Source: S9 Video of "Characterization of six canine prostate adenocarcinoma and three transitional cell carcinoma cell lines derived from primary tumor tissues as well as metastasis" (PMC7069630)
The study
The authors profile nine cell lines grown from dog prostate and urinary bladder tumours, comparing marker staining with the original tissue and measuring growth, drug sensitivity and COX-2 activity in culture.

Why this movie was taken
It is one of nine matching movies, one per cell line, recording morphology and growth behaviour in culture. This one shows TCC1506, from a transitional cell carcinoma of a dog's urinary bladder. No drug treatment is described for these movies. Cells were seeded at 7,500 per well in a 96-well plate and kept under constant heat, humidity and CO2. One position is filmed in a single panel, in greyscale transmitted light with no fluorescent marker (the exact contrast method is not stated), at 100x magnification. One picture was taken every 15 min for a nominal 72 h; the printed clock runs from 0 to 2 days 21 h 15 min (about 69 h). Each picture seems to appear about twice in the file. Scale bar 100 µm.

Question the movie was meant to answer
What do TCC1506 cells look like, and how do they grow and arrange themselves on the well bottom over about three days?

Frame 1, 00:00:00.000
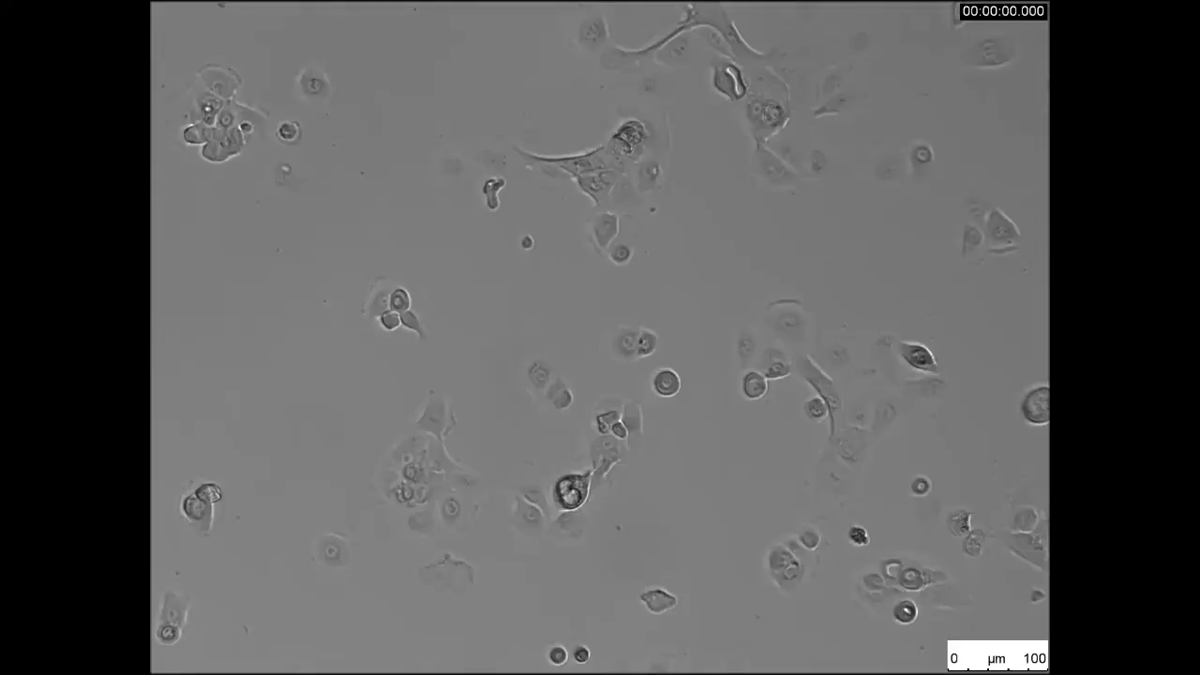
TCC1506 is a line of malignant urothelial cells, derived from the epithelium that lines a dog's bladder. In the intact bladder, urothelial cells adhere to a basement membrane and are held to one another by cadherin junctions; on plastic, such cells grip adsorbed matrix proteins through integrins, spread by pushing out actin-driven lamellipodia, and divide. With no drug present, the movie asks how far this line keeps epithelial habits: whether cells multiply, and whether they cohere into islands or scatter.

At the start the population is sparse, mostly attached, and far from uniform. Many cells are already so thin that they barely refract light, with a faint nucleus inside a broad, flat skirt, while others are still round and bright-edged, so weakly attached, in mitosis or dying; a single frame cannot separate these. Some cells stretch into spindles with long tapering processes, suggesting traction on the substrate. Others sit in small clusters of about three to ten, which could reflect cell–cell adhesion, incomplete dissociation at seeding, or early division. Cell size varies widely, and one large rounded cell near the spread group holds big, clear inclusions, probably vacuoles or an engulfed cell. Ample bare substrate remains, so space should not yet limit growth.

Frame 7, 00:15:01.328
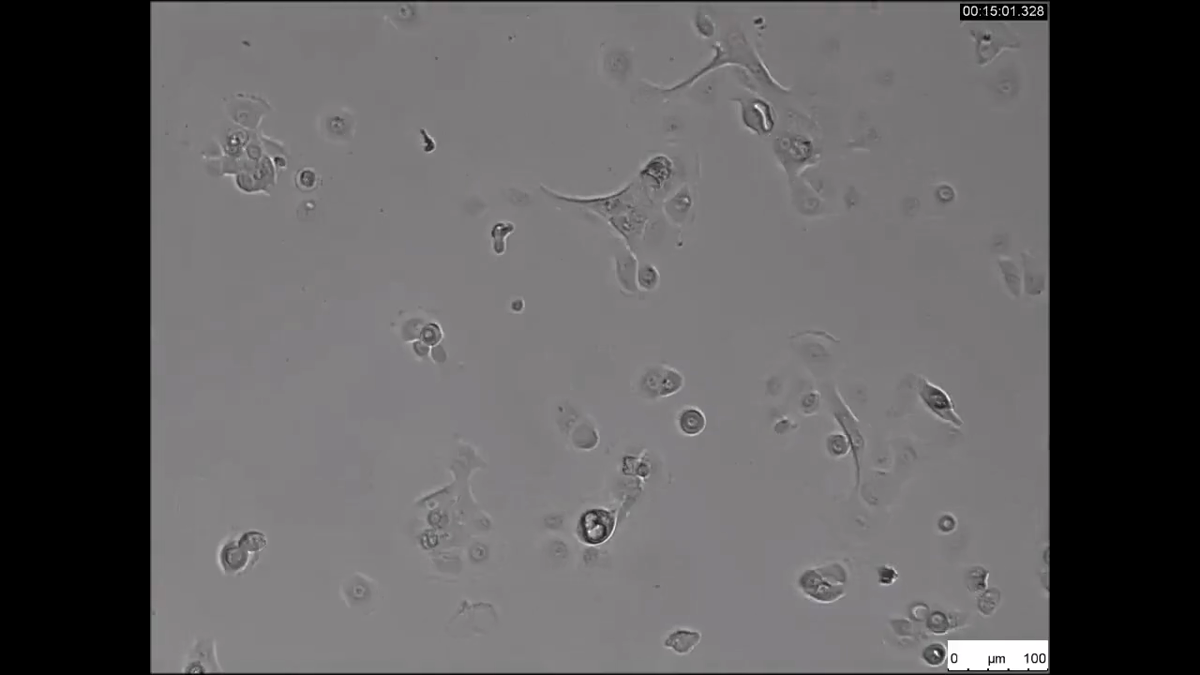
TCC1506 cells are remodelling their edges and contacts within minutes rather than travelling. Nearly the whole population moves together, a stage shift rather than migration, so only changes relative to neighbours count.

On that basis, several bright-edged cells in the upper-left cluster have flattened and pushed out thin, pointed margins, as expected when actin protrusion and new integrin adhesions pull a rounded cell down onto the plastic. A cell below the central spindle-shaped group has lengthened until it appears to touch that group. Lower down, a separate rounded cell now seems to be packed against its neighbours in a compact cluster with sharp internal boundaries. These contacts suggest some cell–cell adhesion, although cadherins are not visible here.

The spindle cells keep their long processes, so their anchorage is stable. Two small bodies move tens of micrometres relative to the rest, too far for likely crawling; they are probably loose cells or fragments. The large cell keeps its inclusions, and I see no clear division.

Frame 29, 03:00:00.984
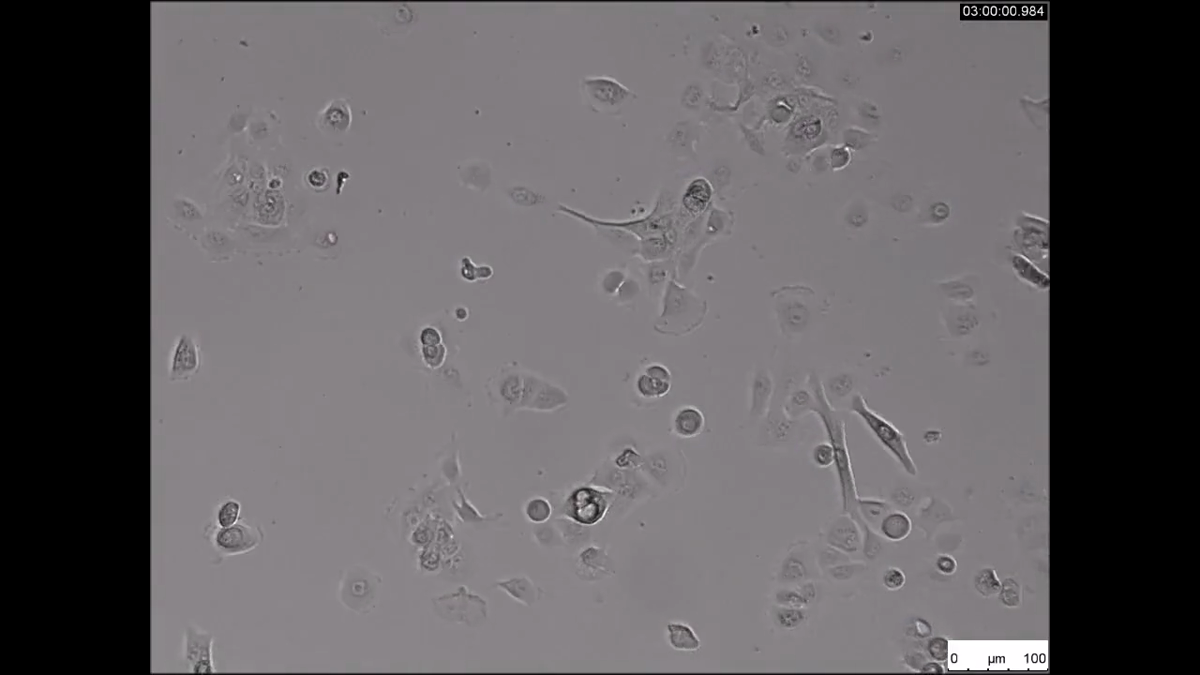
TCC1506 cells are now crawling, spreading and dividing on the plastic. Mitotic cells usually loosen their adhesions and stiffen their cortex to make room for the spindle. This fits a cell below the central spindle-shaped group, which rounds up and then becomes two touching bodies within about half an hour. Two other probable divisions follow the same course: at the upper-left cluster two flat cells replace a round one, and above the lower-left cluster two tapered cells do. Nearer the middle of the field, a bilobed cell rounds and becomes three-lobed, from either abnormal division or an associated cell. One bright cell beside it stays round throughout, too long for a typical unperturbed mitosis, so it is probably arrested or poorly attached.

Below the central group a cell extends a broad fan, consistent with Arp2/3-driven lamellipodial growth. The compact lower cluster loosens, so its contacts are changeable. I earlier called the spindle cells' anchorage stable, but the uppermost one has since lost its long processes; only the central one keeps its long arm.

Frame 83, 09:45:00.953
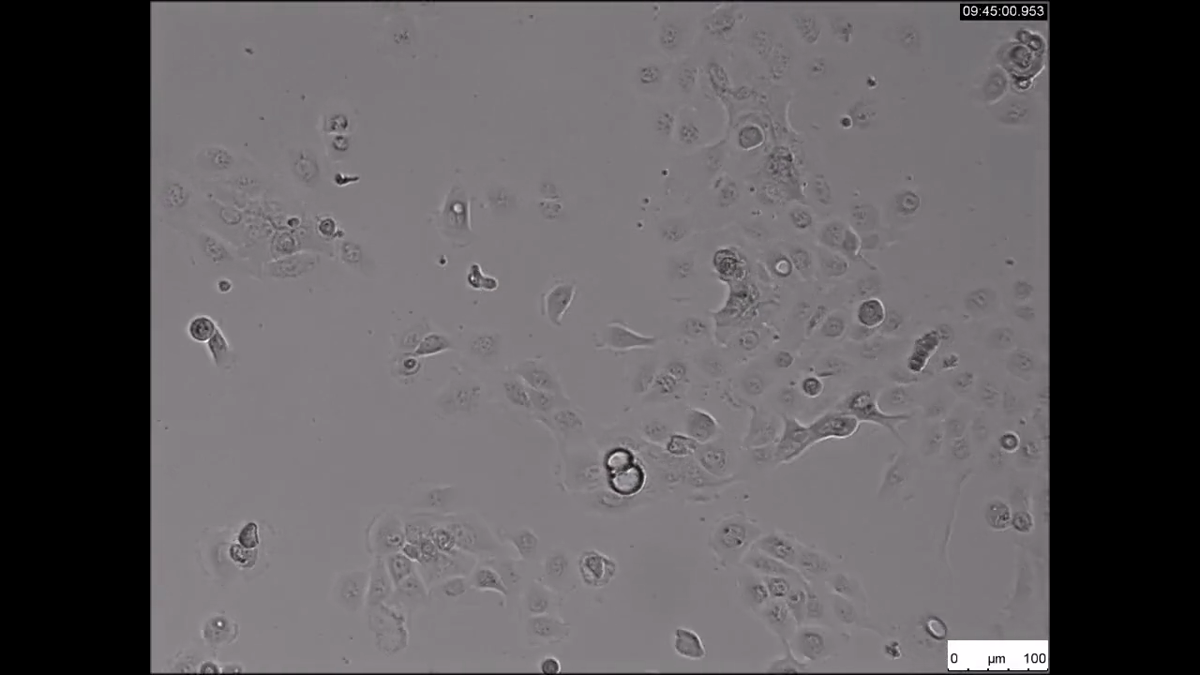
TCC1506 cells are multiplying and flattening while loosely cohesive islands build up. Many more thin cells with clear nuclei now occupy the right half. Division, late spreading and immigration could all contribute, but division is directly supported: the cell beside the upper-left cluster is round by 7.25 h and two bodies by 7.75 h, an isolated cell left of centre rounds by 5.75 h and is two by 7.25 h, and two more cells on the left split at about 7.25 and 8.25 h.

Islands at lower left and lower right now hold closely abutting cells, suggesting stronger adhesion; the lower-right one also holds two touching round pairs at 4.5 h. The spindle shape is reversible: the central group retracts its arm early, and two spindles align side by side, shorten, then join a chain, probably by shifting actomyosin traction. The persistently round cell below the three-lobed one flattens by about 5.5 h without visibly dividing, so late attachment or mitotic slippage fits better than lasting arrest.

The large cell's inclusions swell into two clear spheres, favouring fluid-filled vacuoles, which are known in canine urothelial carcinoma.

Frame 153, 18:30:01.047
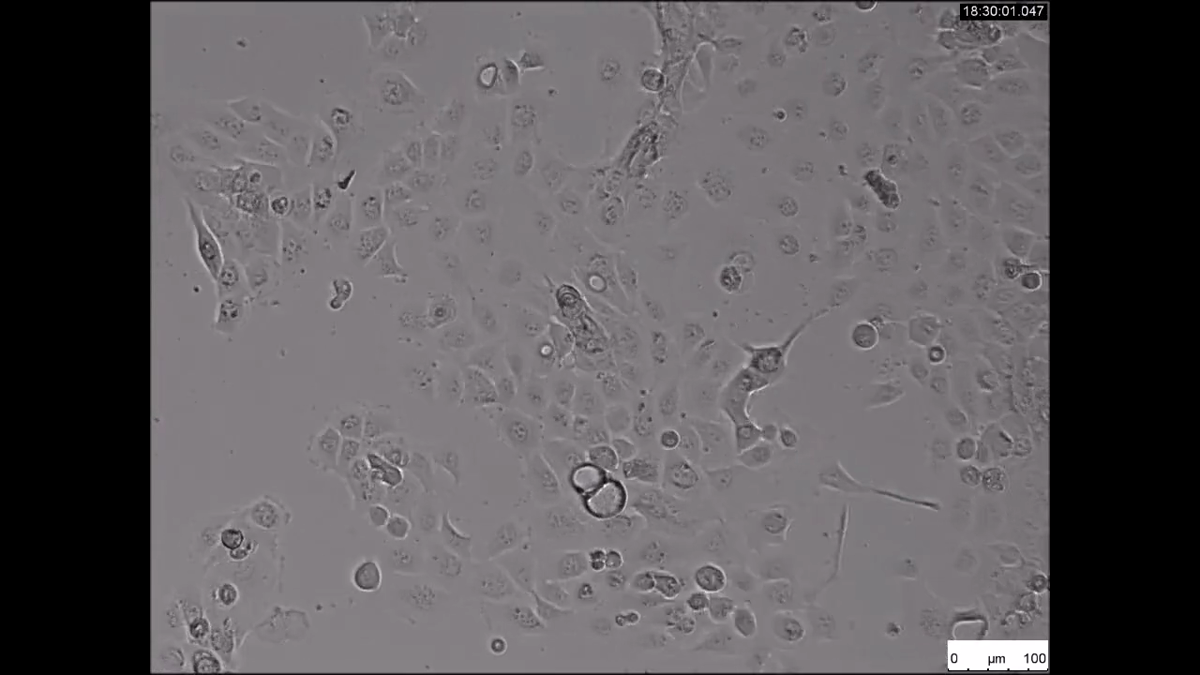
TCC1506 cells are closing the open ground by dividing and by moving as a loose sheet, so separate islands are becoming one population. Flat cells now bridge the gap between the upper-left cluster and the central population. The dark-headed central group shifts left by roughly 160 µm, and a dark ridged clump to its right travels about as far toward the top, while a fleck near the upper-left cluster stays put. This is therefore real transport, and it supports immigration as part of the growth. Crawling into free space, with weak contacts coupling neighbours, would explain it.

Division continues: below the lower-left island, a cell round at 17.75 h is a touching pair by 18.5 h. Beneath the vacuolated cell a loose bright pair turns into a knobbly cluster at about 15 to 17 h, possibly a dying cell.

The contacts remain changeable. The lower-right island breaks up as it shifts left, with several cells there now round. The spindle chain pivots upright, draws out a long arm by 17 h, then contracts. The upper group narrows into a cord, probably under actomyosin tension. The vacuolated cell moves only about 30 µm as neighbours pack around it.

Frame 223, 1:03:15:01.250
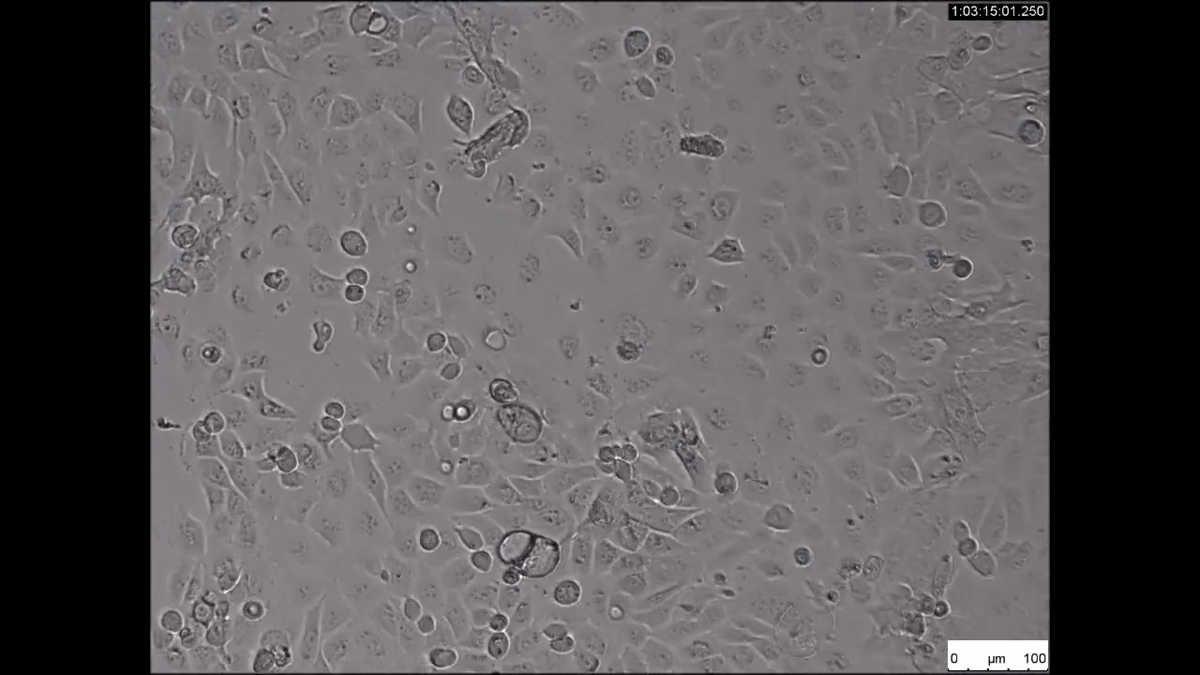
TCC1506 cells have nearly filled the open ground on the left, making one thin, loosely joined monolayer, with growth and migration both contributing. Small flat cells with clear nuclei now cover most of the former gap. Touching round pairs are more frequent, and a chain of several round bodies forms beside the dark ridged clump near 23.75 h, consistent with ongoing division, although weakly attached or dying cells can look similar.

Collective movement continues but is uneven: the ridged clump and the upper cord shift left by roughly 130 to 160 µm, the vacuolated cell by about half as much, so neighbours must slide past one another, as weak junctions allow. The fleck that stayed put earlier is now carried along too.

The right-hand spindle chain withdraws its arm by about 21 h, becomes compact and merges into the central population, suggesting actomyosin contraction. The upper cord extends temporary processes, then breaks into a short clump. The vacuolated cell is no longer nearly fixed: it turns and moves with the crowd, its paired vacuoles intact. Beside it, the central group has condensed into a smooth oval body and a smaller round one that persist for hours, too long for ordinary mitosis.

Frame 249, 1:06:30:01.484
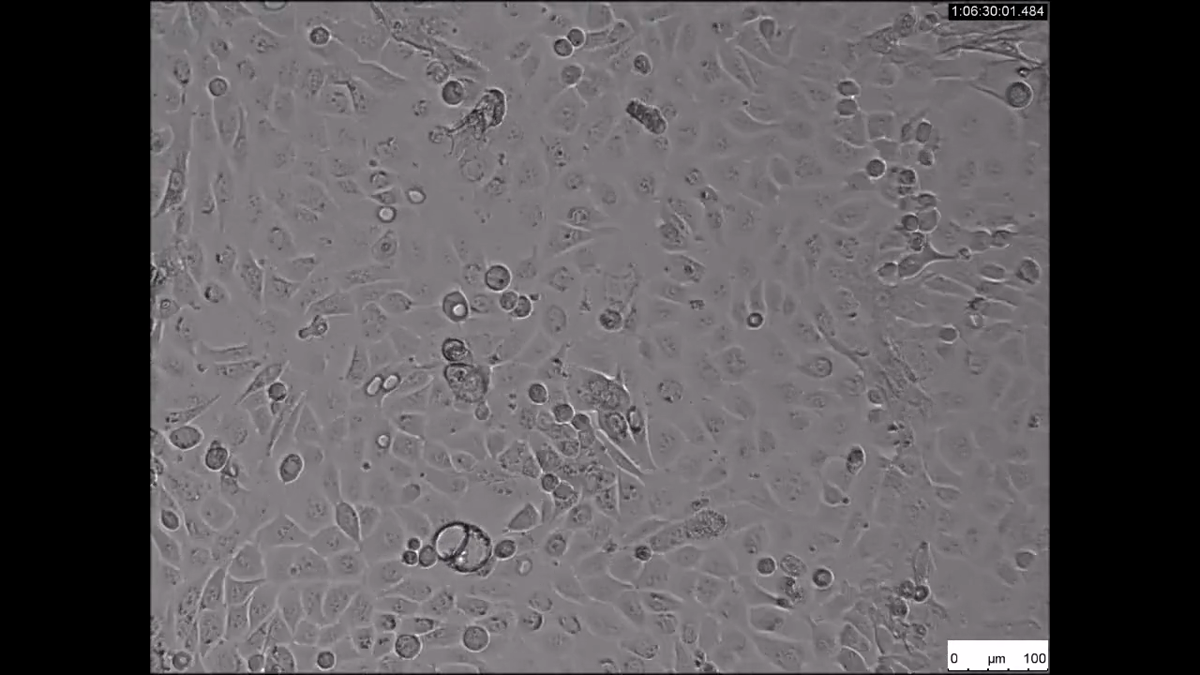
TCC1506 cells are dividing while the lower-left layer becomes more epithelial. There, polygonal cells now meet along sharp shared borders, so crowding and cell–cell adhesion probably both constrain spreading. Divisions are quick: a round cell below the vacuolated one splits by 27.75 h, two neighbours left of the oval body apparently become four by 28.75 h, and another above it splits between 30.25 and 30.5 h. Many round cells also appear at upper right, mostly in the last hour. At least one of them shows a bar like a metaphase plate at 30.25 h and is a touching pair by 30.5 h, so clustered mitoses explain part of this, with contraction or weakened adhesion possible for others.

Much of the population still drifts left and upward, while the short upper clump lags. The former right-hand spindle chain, now central, spreads again into a broad, pointed shape by about 29 h, so its compaction was reversible. The vacuolated cell turns as neighbours pass, keeping both vacuoles. Above the persistent oval body, a flat cell that has carried a clear rimmed compartment for hours rounds up around it by 30.5 h, so the compartment is probably that cell's own vacuole rather than a freshly engulfed body.

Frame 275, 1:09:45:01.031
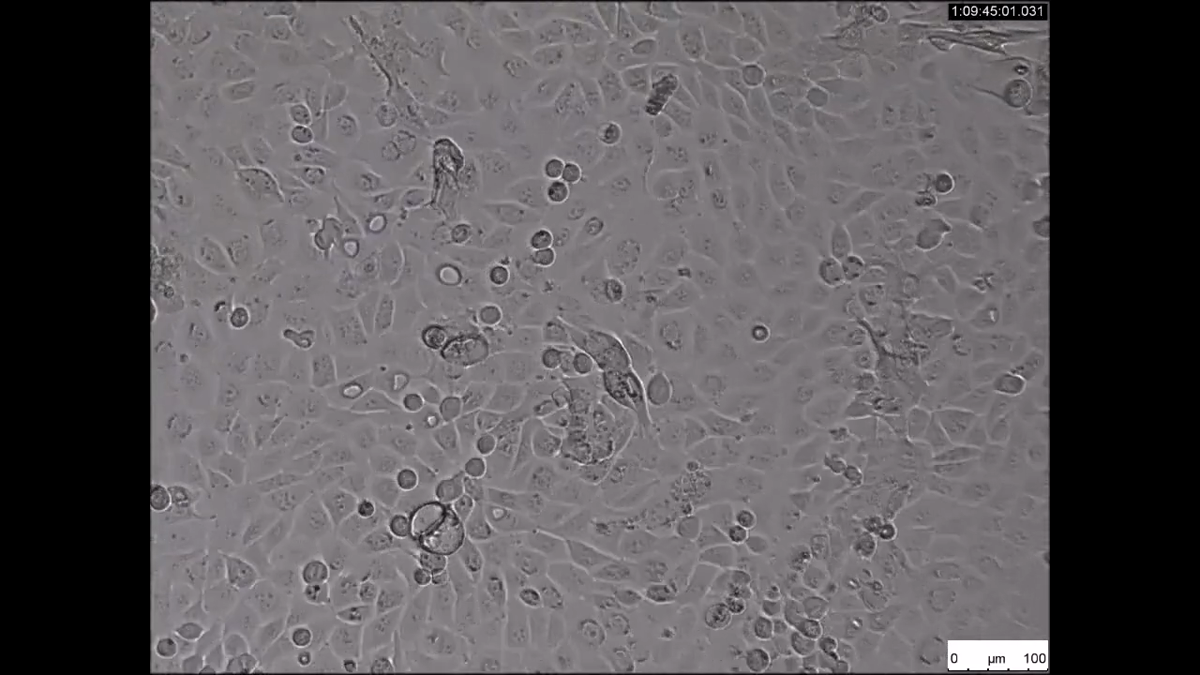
TCC1506 cells keep rounding, dividing and respreading inside a nearly continuous layer, so crowding has not stopped proliferation. Most of the upper-right round cells flatten or disperse within about an hour, which fits brief mitoses or contraction better than mass death. One division is clear: between the short upper clump and the ridged clump, a large round cell at 33.25 h is two touching bodies by 33.5 h, beside a smaller cell.

Below this site, two flat cells draw apart between 30.75 and 31 h, leaving a thin strand roughly 100 µm long, and both are round by 31.25 h. The upper one appears as two bodies by 31.75 h. The lower, nearly 40 µm across, abruptly becomes at least two dark lobes at 32.25 h, which flatten by 32.5 h as the strand recoils to a stub. Both cells thus probably rounded for mitosis, and the strand is most likely a retraction fibre; a membrane nanotube remains possible.

The cell with the clear vacuole stays round for only about half an hour and respreads by 31.25 h, its vacuole intact, a brief rounding compatible with mitosis. Round cells now gather at lower right, and polygonal contacts strengthen near the top. The vacuolated cell keeps both vacuoles.

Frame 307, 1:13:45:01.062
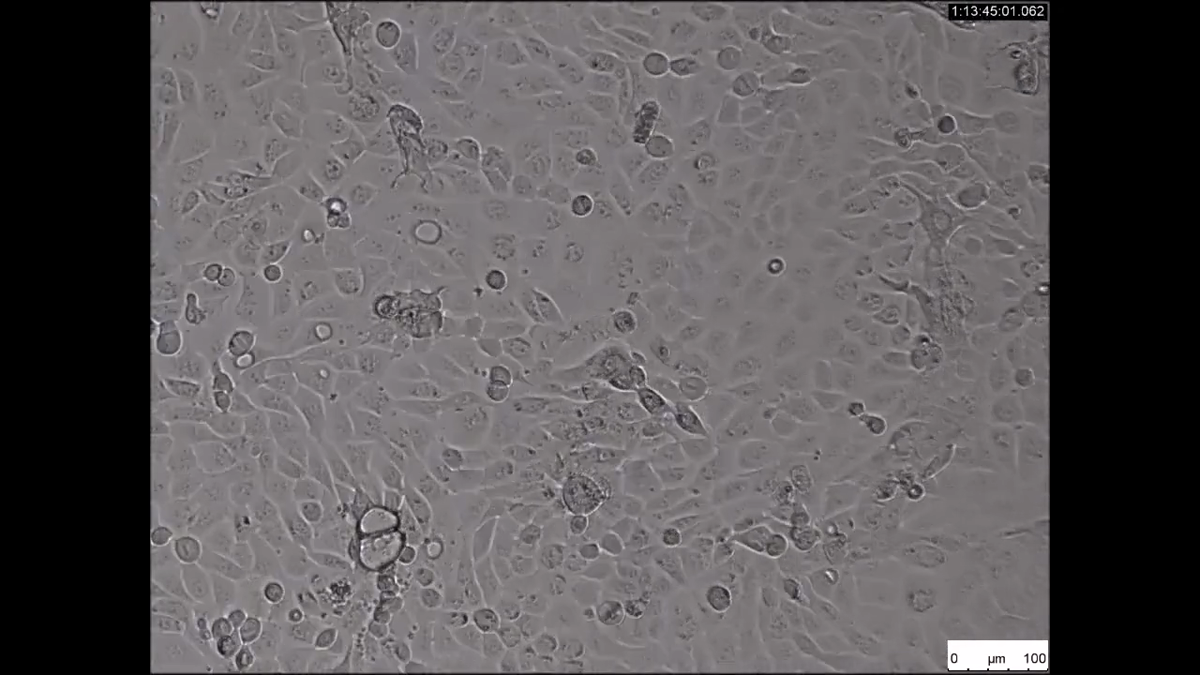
TCC1506 cells keep the layer continuous while reversing between compact and spread shapes, so lasting compaction here need not mean death. The smooth oval group beside its small round companion puts out spiky projections by 35 h and flattens by 37.75 h, probably because cortical actomyosin tension relaxes and new adhesions form. The central chain does the opposite first: it contracts by 35 h, then by 37.75 h stretches into a row of tapered cells. Two round bodies at its lower end may be daughters of one division. Below them, a large granular cell stretched at 36.25 h has rounded up by 37.75 h; whether for mitosis or from contraction is unclear.

One probable death stands out: a grape-like granular cluster is present beside the vacuolated cell by 35 h and looser later, suggesting apoptotic fragmentation, though loose debris is possible.

The vacuolated cell turns, keeps both vacuoles and moves away from the oval group, consistent with a sheet whose cells still exchange neighbours.

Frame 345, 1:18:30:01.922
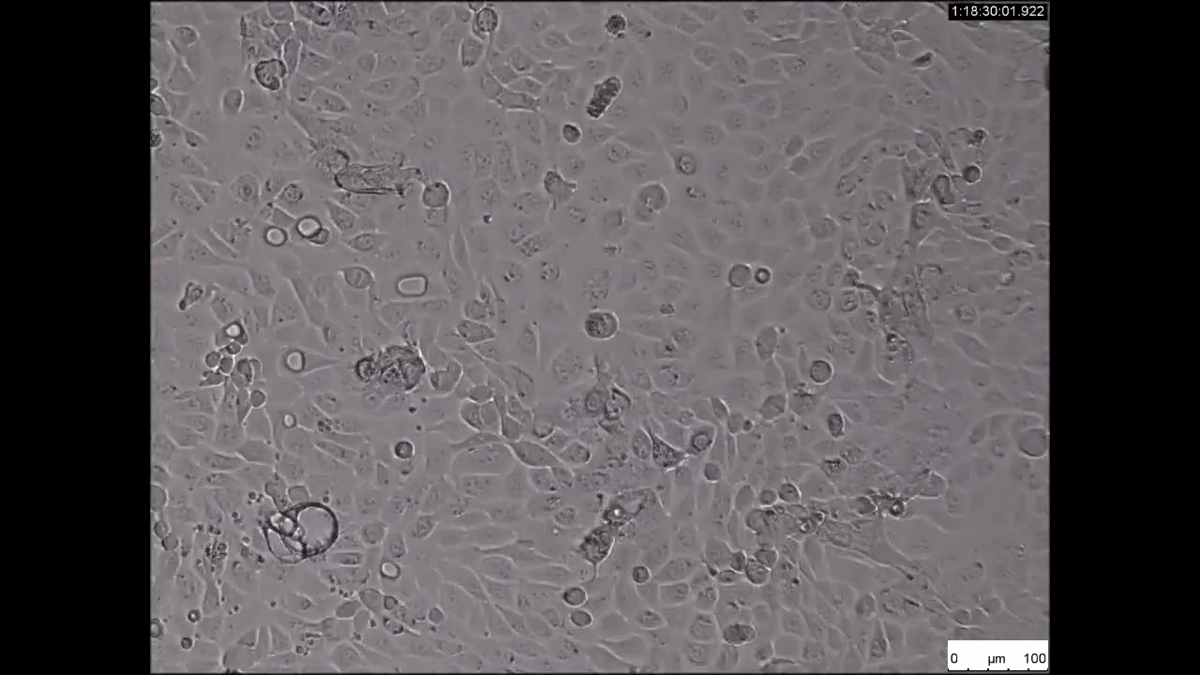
TCC1506 cells keep renewing a continuous layer by rounding and respreading, but the vacuolated cell, stable for more than a day, is now reorganising. Its paired vacuoles keep their flat shared wall until about 40.75 h. By 41.75 h one appears as a large sphere beside smaller, angular compartments. Collapse or fragmentation of the other vacuole would explain this, though rotation with overlap could too. The granular cluster beside it repeatedly loosens and regathers without respreading, which fits apoptotic remains or loose debris better than a living cell.

Between the oval group and the central chain, a touching round pair persists about 3.5 h, becomes three and then four lobes between 41.5 and 42.25 h, and by 42.5 h flat polygonal cells occupy the site. Delayed daughter spreading or a second, possibly abnormal, division would fit.

The large granular cell turns spiky by 38.5 h and respreads without clearly dividing, favouring contraction over mitosis. The chain stretches until 40 h, then loosens and flattens. The oval group and vacuolated cell draw closer, reversing their earlier separation.

